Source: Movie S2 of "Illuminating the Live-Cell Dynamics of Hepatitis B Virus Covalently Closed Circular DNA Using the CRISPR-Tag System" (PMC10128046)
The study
The authors build a system to see recombinant hepatitis B virus cccDNA (rcccDNA, a circular viral DNA) in living cells. The DNA carries a CRISPR-Tag, a short array of target sites. Guide RNAs bring dCas9 carrying many split-GFP copies to the tag, so tagged DNA can appear as green foci. The cells are DI-3, a HepG2-derived clone stably expressing dCas9-14xGFP11 and GFP1-10-NLS.

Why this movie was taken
It is part of the characterisation of a fluorescent cell cycle indicator, added so that mitosis events could be captured more efficiently. Left panel, red: mCherry-hGeminin(1–110), designed to label nuclei in S/G2/M phase. Right panel, green: GFP of the CRISPR imaging system, showing HBV rcccDNA–CRISPR-Tag loci. The two panels show the same field. One image every 5 min; printed clock 0 to 120 min. The caption says both single plane and maximum-intensity z projection, so which applies is unclear. Scale bar 10 µm.

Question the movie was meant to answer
How does the indicator's red fluorescence relate to cell cycle stage in these cells, and can the green viral DNA foci be followed alongside it?

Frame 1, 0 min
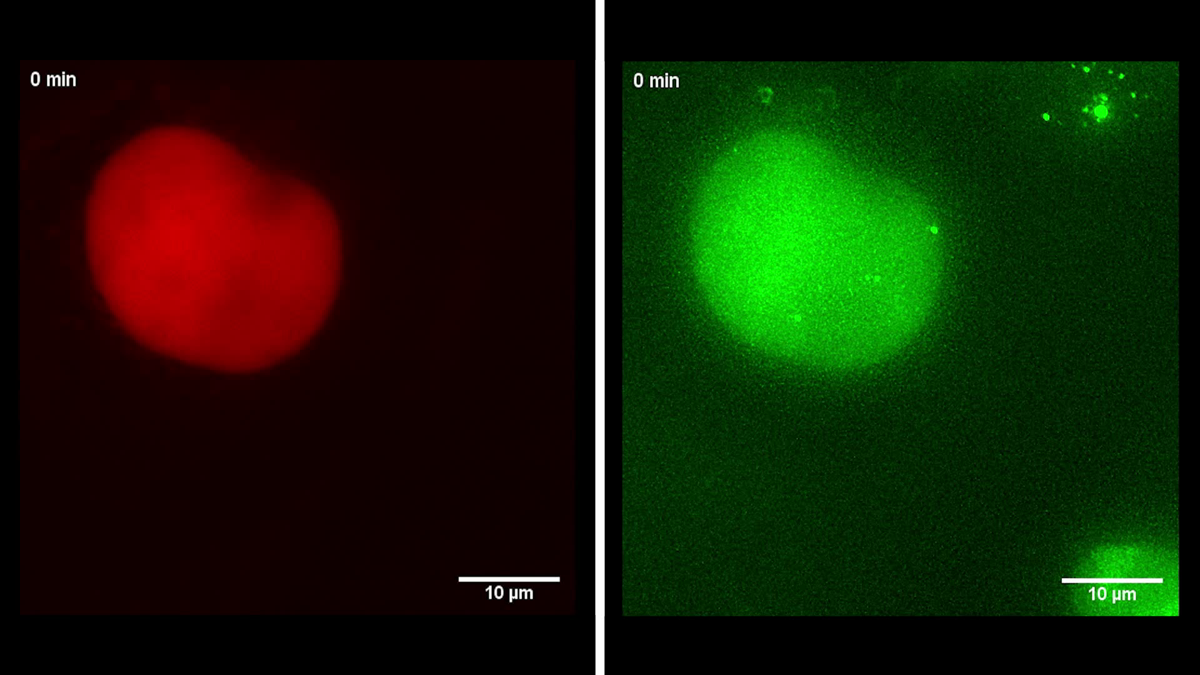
The cell is in S, G2 or very early mitosis, with its nucleus still closed: mCherry-hGeminin(1–110) fills one large, indented nucleus about 25 µm across, with a sharp boundary. From other work, APC/C-Cdh1 marks this geminin fragment for destruction in G1, and the fragment builds up once that ligase is switched off near S-phase entry. The indicator therefore cannot separate S from G2; the large nucleus would fit G2, but also a polyploid hepatoma cell. A neighbouring nucleus at the field edge has GFP but no detectable mCherry, so it is probably in G1 or simply lacks the reporter.

GFP reports where dCas9-14xGFP11 and GFP1-10-NLS assemble. Most of it is a diffuse nuclear pool, probably complexes not bound to the tag. Against this haze stand a few candidate rcccDNA foci: a bright one at the nuclear periphery, a close pair in the interior and another single spot. Each could be one tagged circle or several clustered together. The bright puncta outside this nucleus, by contrast, are probably aggregates or autofluorescence.

HBV cccDNA persists as an episome with no known centromere, so mitosis should test its inheritance: the envelope breaks down, and the viral DNA must stay with the chromosomes to re-enter a daughter nucleus.

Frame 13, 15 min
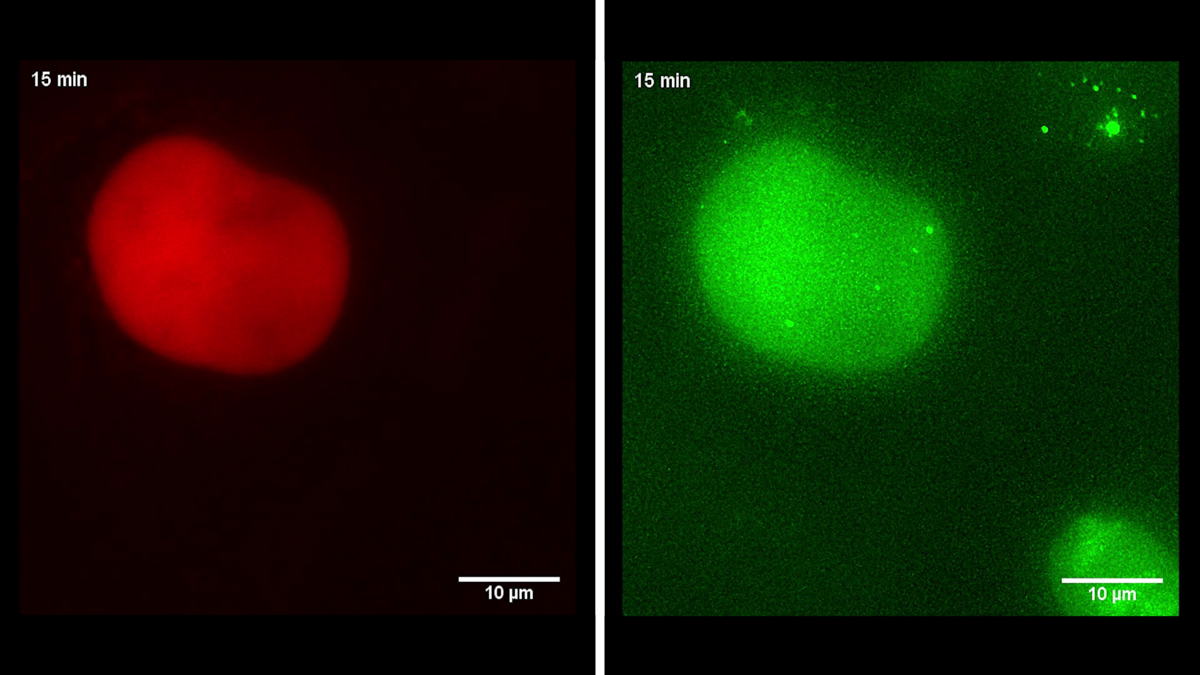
The cell is still in S, G2 or very early mitosis: mCherry-hGeminin(1–110) remains strong and confined to the nucleus, so the envelope still holds and the indicator has not begun to be degraded. The nuclear notch has become shallower, which probably reflects cytoskeletal forces or cell movement. The neighbouring nucleus has moved further into view and still shows no mCherry.

The rcccDNA foci differ in mobility. The bright peripheral focus and the single focus across the nucleus keep roughly the same separation, about 15–17 µm, as if tethered to chromatin or confined by it. The peripheral one now lies slightly inside the edge, so lasting attachment to the envelope is less certain. Of the close pair, one spot probably persists, while the other seems to move several micrometres away within 5 min; more faint spots appear by 15 min. Free episomes could diffuse that far, but foci changing focal plane could look the same, so their identities, and any gain in copies, cannot be established.

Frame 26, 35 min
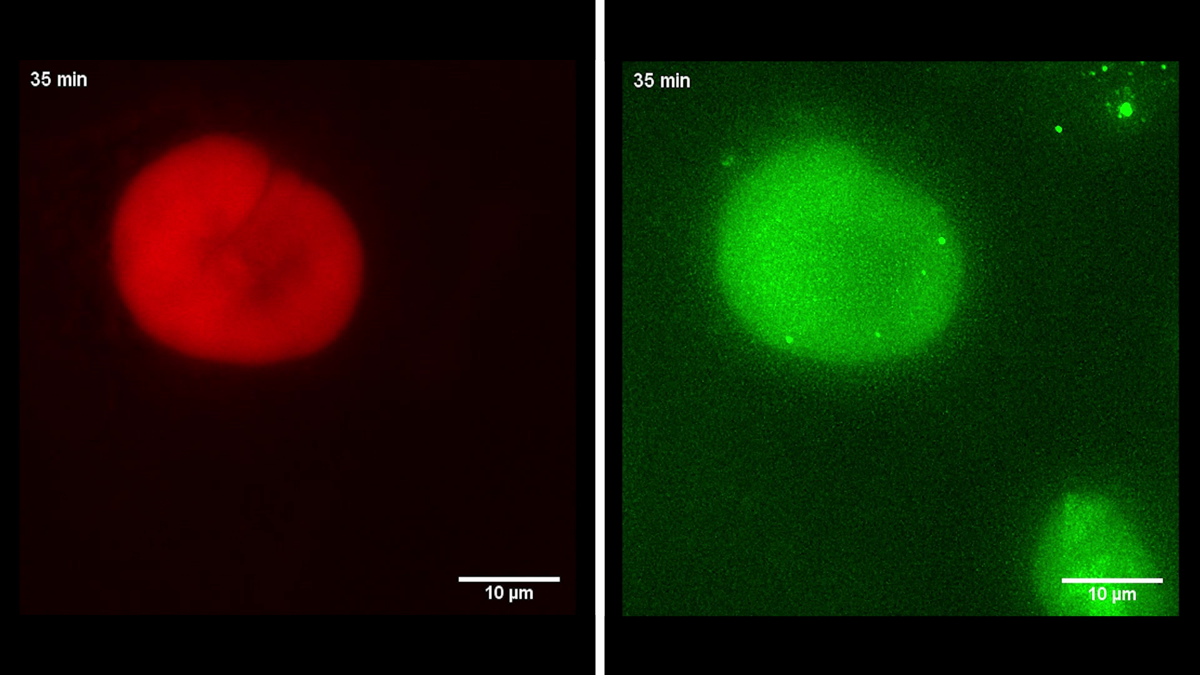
The nucleus is folding in on itself while still closed. From about 25 min, the notch sharpens into a narrow cleft that cuts some 7–9 µm toward the nuclear centre by 30 min and persists. Its inner end forks by 30 min, and one arm runs into a dim patch in the nuclear interior. mCherry-hGeminin is excluded from these lines, so they are probably cytoplasm lined by nuclear envelope; the dim patch could be the base of the fold or a nucleolus. The earlier shallowing was therefore not a lasting relaxation. In other cells, dynein pulling microtubules against the envelope makes such folds at prophase, so late G2 or prophase is plausible, but interphase cytoskeletal pressure can do the same. Strong, confined mCherry argues against envelope breakdown or geminin loss so far.

The peripheral rcccDNA focus stays within 1–2 µm of the nuclear edge. The single focus across the nucleus moves from about 4 µm inside to the opposite margin, 1–2 µm from the edge, by 25 min, so the two reach about 20 µm apart before settling near 18 µm. Another interior focus probably shifted about 4 µm toward the margin within 5 min, then stayed near there. Both suggest mobility followed by confinement, though nuclear deformation or rotation could carry them. Fainter spots come and go, so copy number remains uncertain.

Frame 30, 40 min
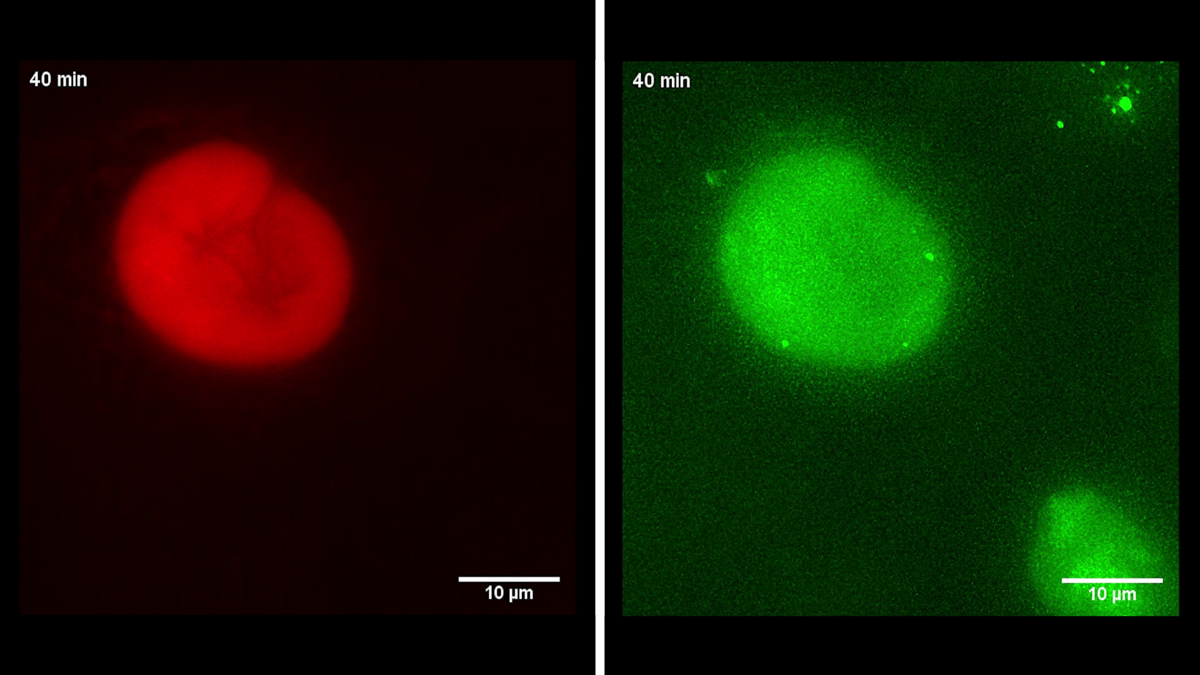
The nucleus is buckling more extensively while its envelope still holds. The forked cleft has become a sharper network of narrow, mCherry-poor grooves that meet in the nuclear interior, and the outline has shrunk by about 4% in diameter, from roughly 23.5 to 22.5 µm on average. Envelope folds seen face-on would explain the grooves, and their spread favours the fold reading of the dim interior patch over a nucleolus. The same grooves are barely visible in GFP, so they may be shallow or the two channels may sample depth differently. Increasing microtubule pull before envelope breakdown is a plausible cause, which makes prophase somewhat more likely. A change in focal plane or cell rounding could also reveal such folds and shrink the outline, and no condensed chromosomes are resolved. mCherry-hGeminin stays strong and nuclear, so neither breakdown nor degradation has begun.

The two long-lived rcccDNA foci move closer, from about 18 to 17 µm apart, roughly in step with the nucleus, as expected if they are held within its structure. One faint focus is lost from view; another near the margin may have shifted about 3 µm, or may be a different spot.

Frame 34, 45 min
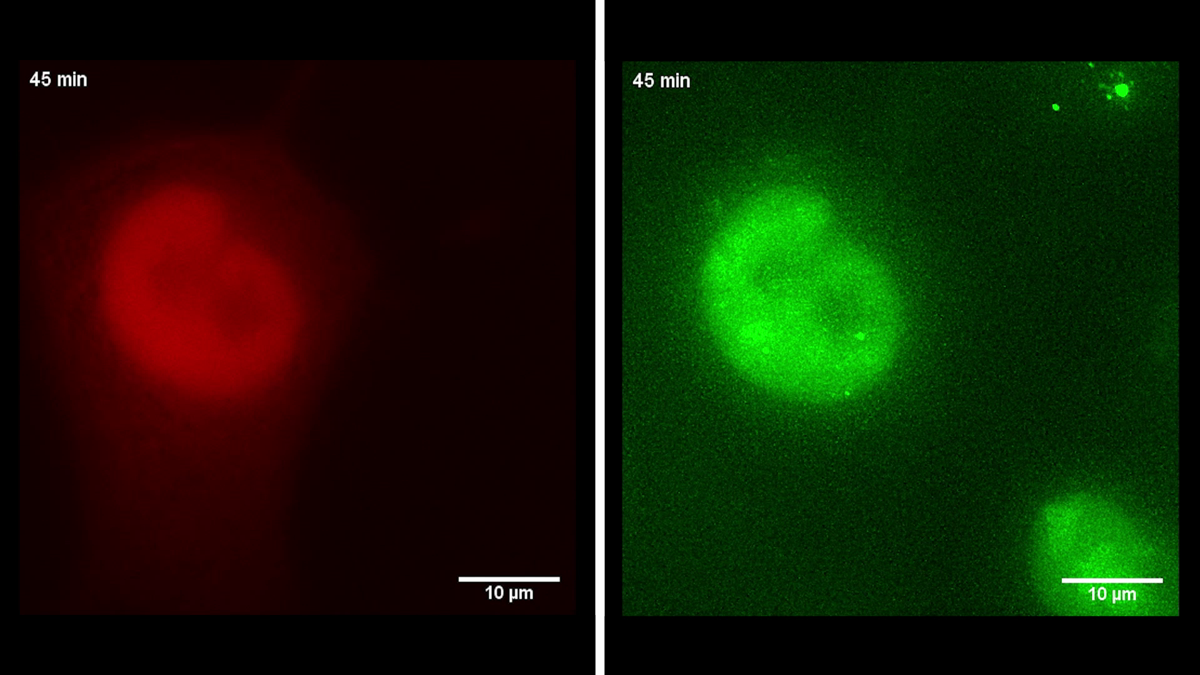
The nuclear barrier is failing, which makes entry into mitosis much more likely. mCherry-hGeminin now fills the surrounding cytoplasm and outlines the cell while its nuclear signal falls; its total over the cell drops by only about 4–5%, so the protein has mainly redistributed. The nucleus stays brighter than the cytoplasm, so leakage is probably early or partial. In other cells, disassembly of nuclear pores opens the envelope before it fragments. The nucleus also shrinks from about 23 to 21 µm across, and its grooves give way to two broader hollows beside the cleft, consistent with late prophase. A mechanical rupture could leak too, but would usually reseal.

GFP shows no comparable escape: well away from the nucleus, the cytoplasm gains mCherry but almost no GFP. Fully loaded dCas9-14xGFP11 complexes are far larger than the geminin reporter, so they may pass more slowly. GFP becomes patchier, but its pattern closely follows that of mCherry, so the patches mostly reflect the folded nuclear shape and are weak evidence for binding to condensing chromatin.

Two rcccDNA foci remain visible, about 6 µm apart and probably the former peripheral and marginal ones, now closer together. The focus across the nucleus is lost from view, perhaps out of focus.

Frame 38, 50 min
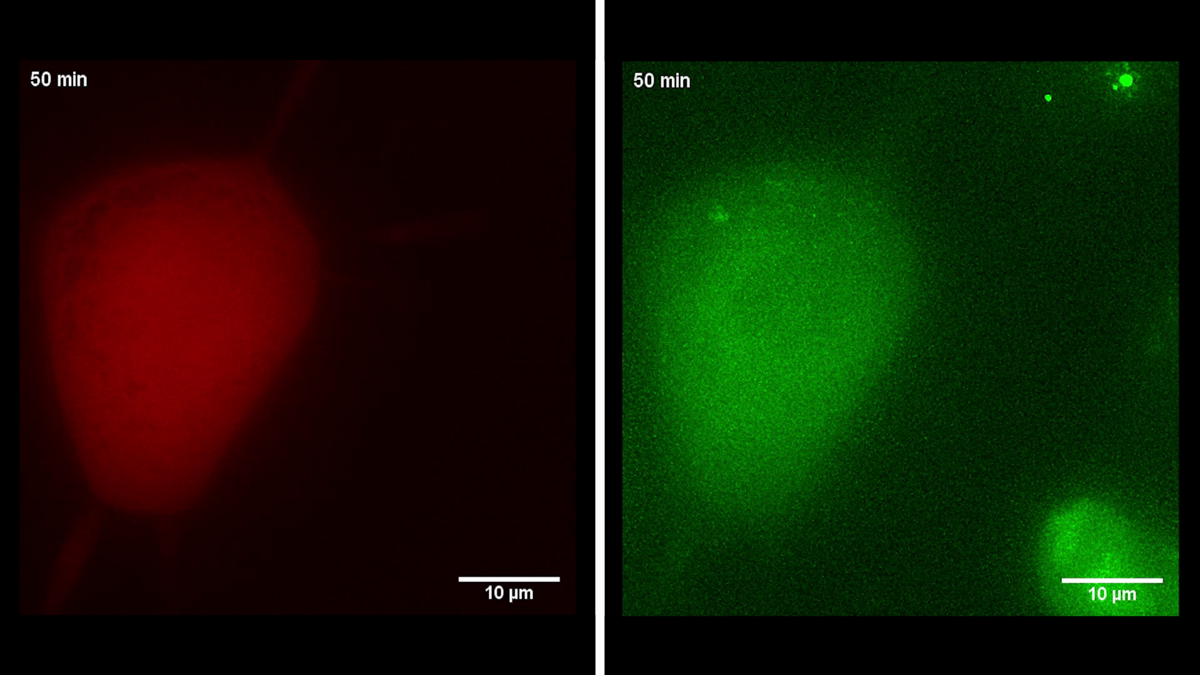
The nuclear envelope has now opened fully and the cell has entered prometaphase, settling the earlier doubt about a transient rupture. mCherry-hGeminin fills the whole cell with no nuclear boundary left. Because it remains strong, the loss of nuclear signal is mixing rather than destruction, and APC/C-driven degradation has not visibly begun. The cell is also retracting its edges, leaving thin fibres behind, as rounding mitotic cells do.

The GFP pool follows within 5 min, diluting across the cell while the neighbouring nucleus stays bright, so bleaching is not the cause. This delay supports early pore leakage that held back large dCas9 complexes. No chromosome shape stands out in GFP; relative to mCherry it is even slightly sparser where the nucleus stood, so little of it can be bound to the chromosomes at this point.

No rcccDNA focus can be followed with confidence, even with the haze reduced. In a companion movie of the same tagging system with labelled chromosomes, HBV foci stay visible after envelope opening and drift off the chromosomes. Wholesale release of dCas9 from the tag is therefore not the favoured explanation; foci that scattered out of focus are more likely. Loss of viral DNA cannot be inferred. The irregular patch near the cell margin matches a faint spot already outside the nucleus, so it is probably cytoplasmic material.

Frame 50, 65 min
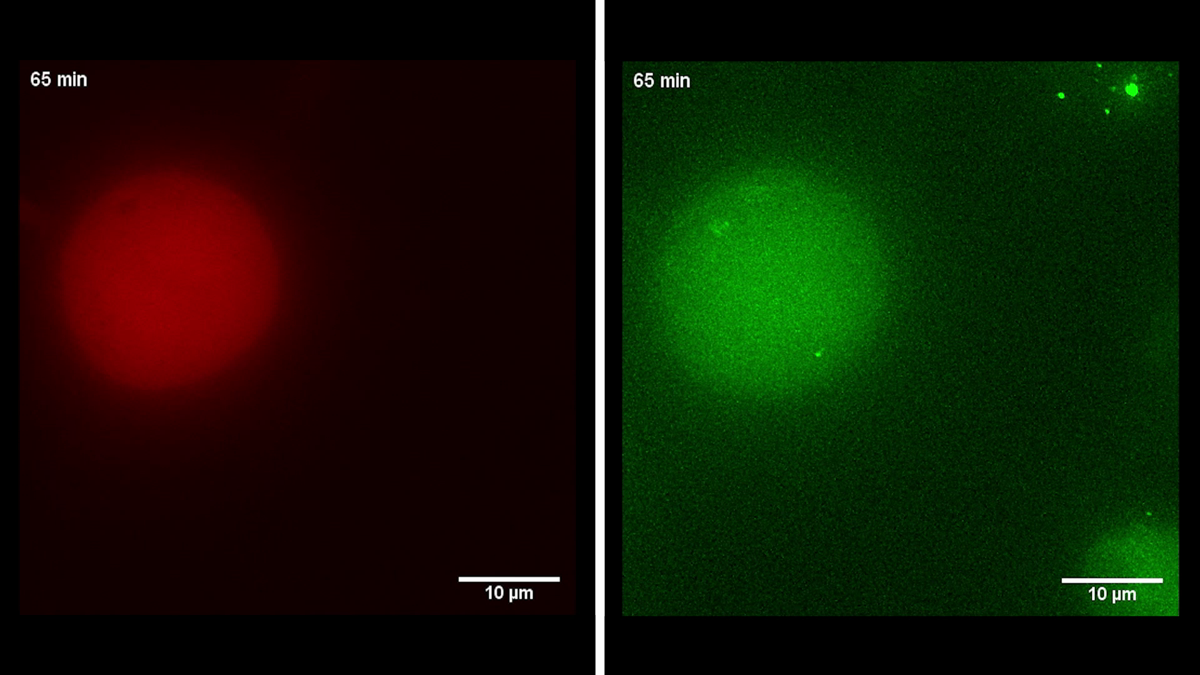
The cell has rounded up fully for mitosis and has probably lined up its chromosomes. It shrinks from a pear about 36 µm long to a near-circle about 23 µm across by 65 min. The long end retracts steadily and the trailing fibres largely fade. In other cells, Ect2–RhoA-driven actomyosin tension, weakened adhesion and osmotic pressure produce this rounding, giving the spindle room. At 60 and 65 min a faint straight band crosses the cell centre, where mCherry-hGeminin is about 3–4% lower and GFP relatively higher. A metaphase plate that displaces the soluble reporter would explain it, although no chromosome marker confirms this.

mCherry-hGeminin stays strong throughout the cell. Its total falls by about 15% from 50 to 65 min, but GFP falls just as much, so shape, focus or bleaching is the likely cause and the APC/C has probably not begun destroying it, as expected while the spindle checkpoint is active.

A compact, bright GFP focus appears at 65 min, about 2 µm inside the cell margin. It may be rcccDNA drifting into focus, since in a companion movie HBV foci float free of the chromosomes at this stage, but it cannot be linked to an earlier focus. The irregular marginal patch persists through rounding, supporting cytoplasmic material. The mCherry-negative neighbour has drifted toward the field edge and dimmed, perhaps leaving focus.

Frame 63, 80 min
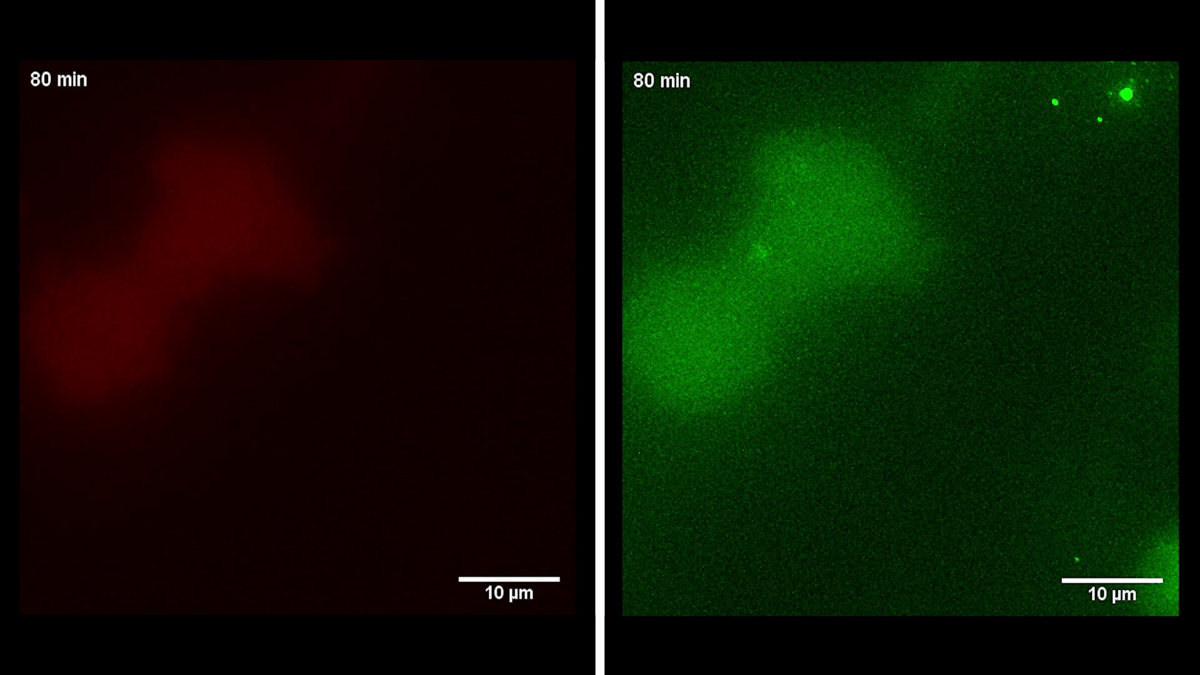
The cell has left metaphase and is dividing. The faint central band seen earlier is still present at 70 min and nearly gone at 75 min. Between 75 and 80 min the round cell becomes two lobes spanning about 36 µm, joined by a neck roughly 10 µm wide. The lobes separate at right angles to the band, as expected if it was the metaphase plate. Anaphase and furrowing therefore fall largely within one or two sampling gaps, some 30 min after envelope opening. In other cells, RhoA drives a contractile actomyosin ring at this step. The angular edge of one lobe suggests early respreading or polar blebbing.

mCherry-hGeminin loses about a fifth of its total between 70 and 75 min, while the cell is still round, and is roughly halved by 80 min. GFP drops only about 2% and then 5%, so thinning or focus cannot explain this. Satisfying the spindle checkpoint probably released APC/C-Cdc20, which targets geminin and securin; Cdh1 later sustains destruction into G1.

The compact focus of 65 min is probably still there at 70 min, dimmer and 4–5 µm farther along the margin. At 75 min it is gone, and another compact spot shines more than 10 µm away, near the irregular patch. Mobile rcccDNA crossing the focal plane is possible, but neither can be identified, and none can be assigned to a daughter at 80 min. The irregular patch persists beside the neck. Viral DNA inheritance remains unresolved.

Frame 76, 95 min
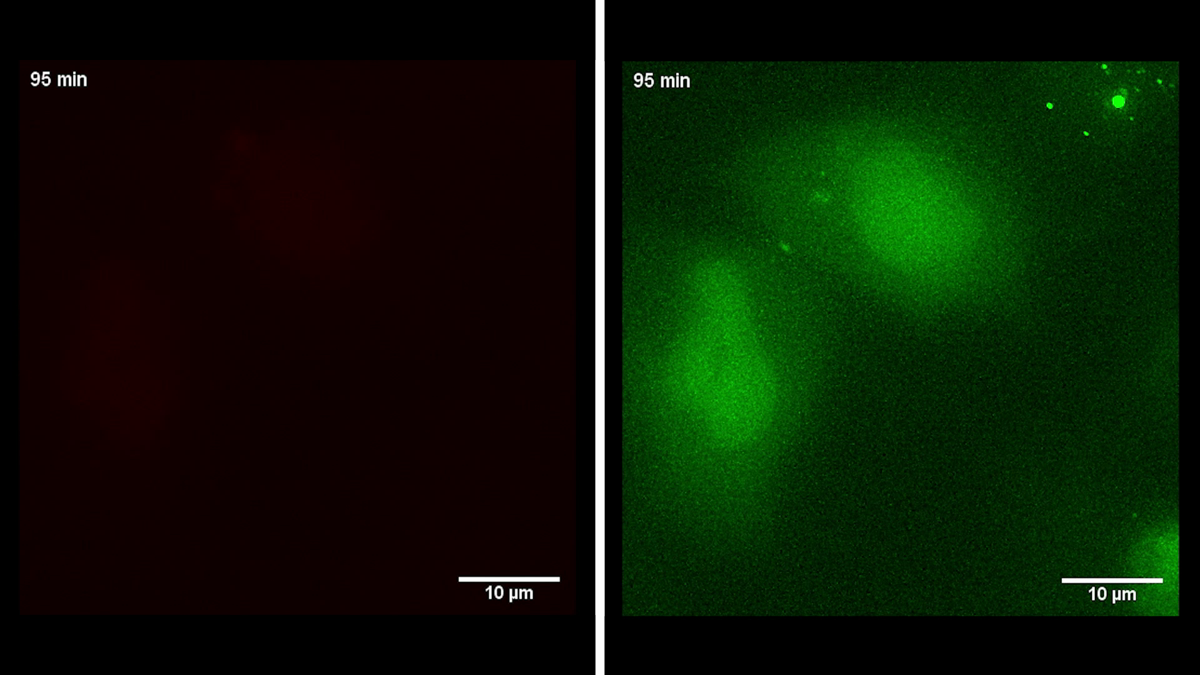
The two daughters have separated and are rebuilding import-competent nuclei as they enter G1. The neck is gone by 85 min, although a thin bridge could remain unseen, and both cells respread. Both probes are still diffuse at 85 min. By 90 min the last mCherry-hGeminin outlines a nucleus in each daughter, and GFP starts to concentrate in the same places, more clearly in one daughter; by 95 min GFP fills distinct nuclei in both. The geminin fragment carries its own nuclear localization signal (PMC10958192), so both daughters had probably resealed their envelopes and restarted importin-driven import by 90 min. One nucleus is a compact oval, roughly 13 µm wide; the other is tapered and about 19 µm long, perhaps still expanding.

mCherry-hGeminin halves about every 5–6 min from 80 to 95 min and ends near 5% of its pre-mitotic total, while GFP persists, so destruction rather than thinning explains the loss. APC/C-Cdh1 probably now sustains degradation.

No convincing rcccDNA focus appears in either nucleus, despite restored GFP. The irregular patch, which also carries mCherry, stays in one daughter's cytoplasm, outside its nucleus. A small elongated speck between the daughters has no mCherry and could be midbody-associated or a fragment of it.

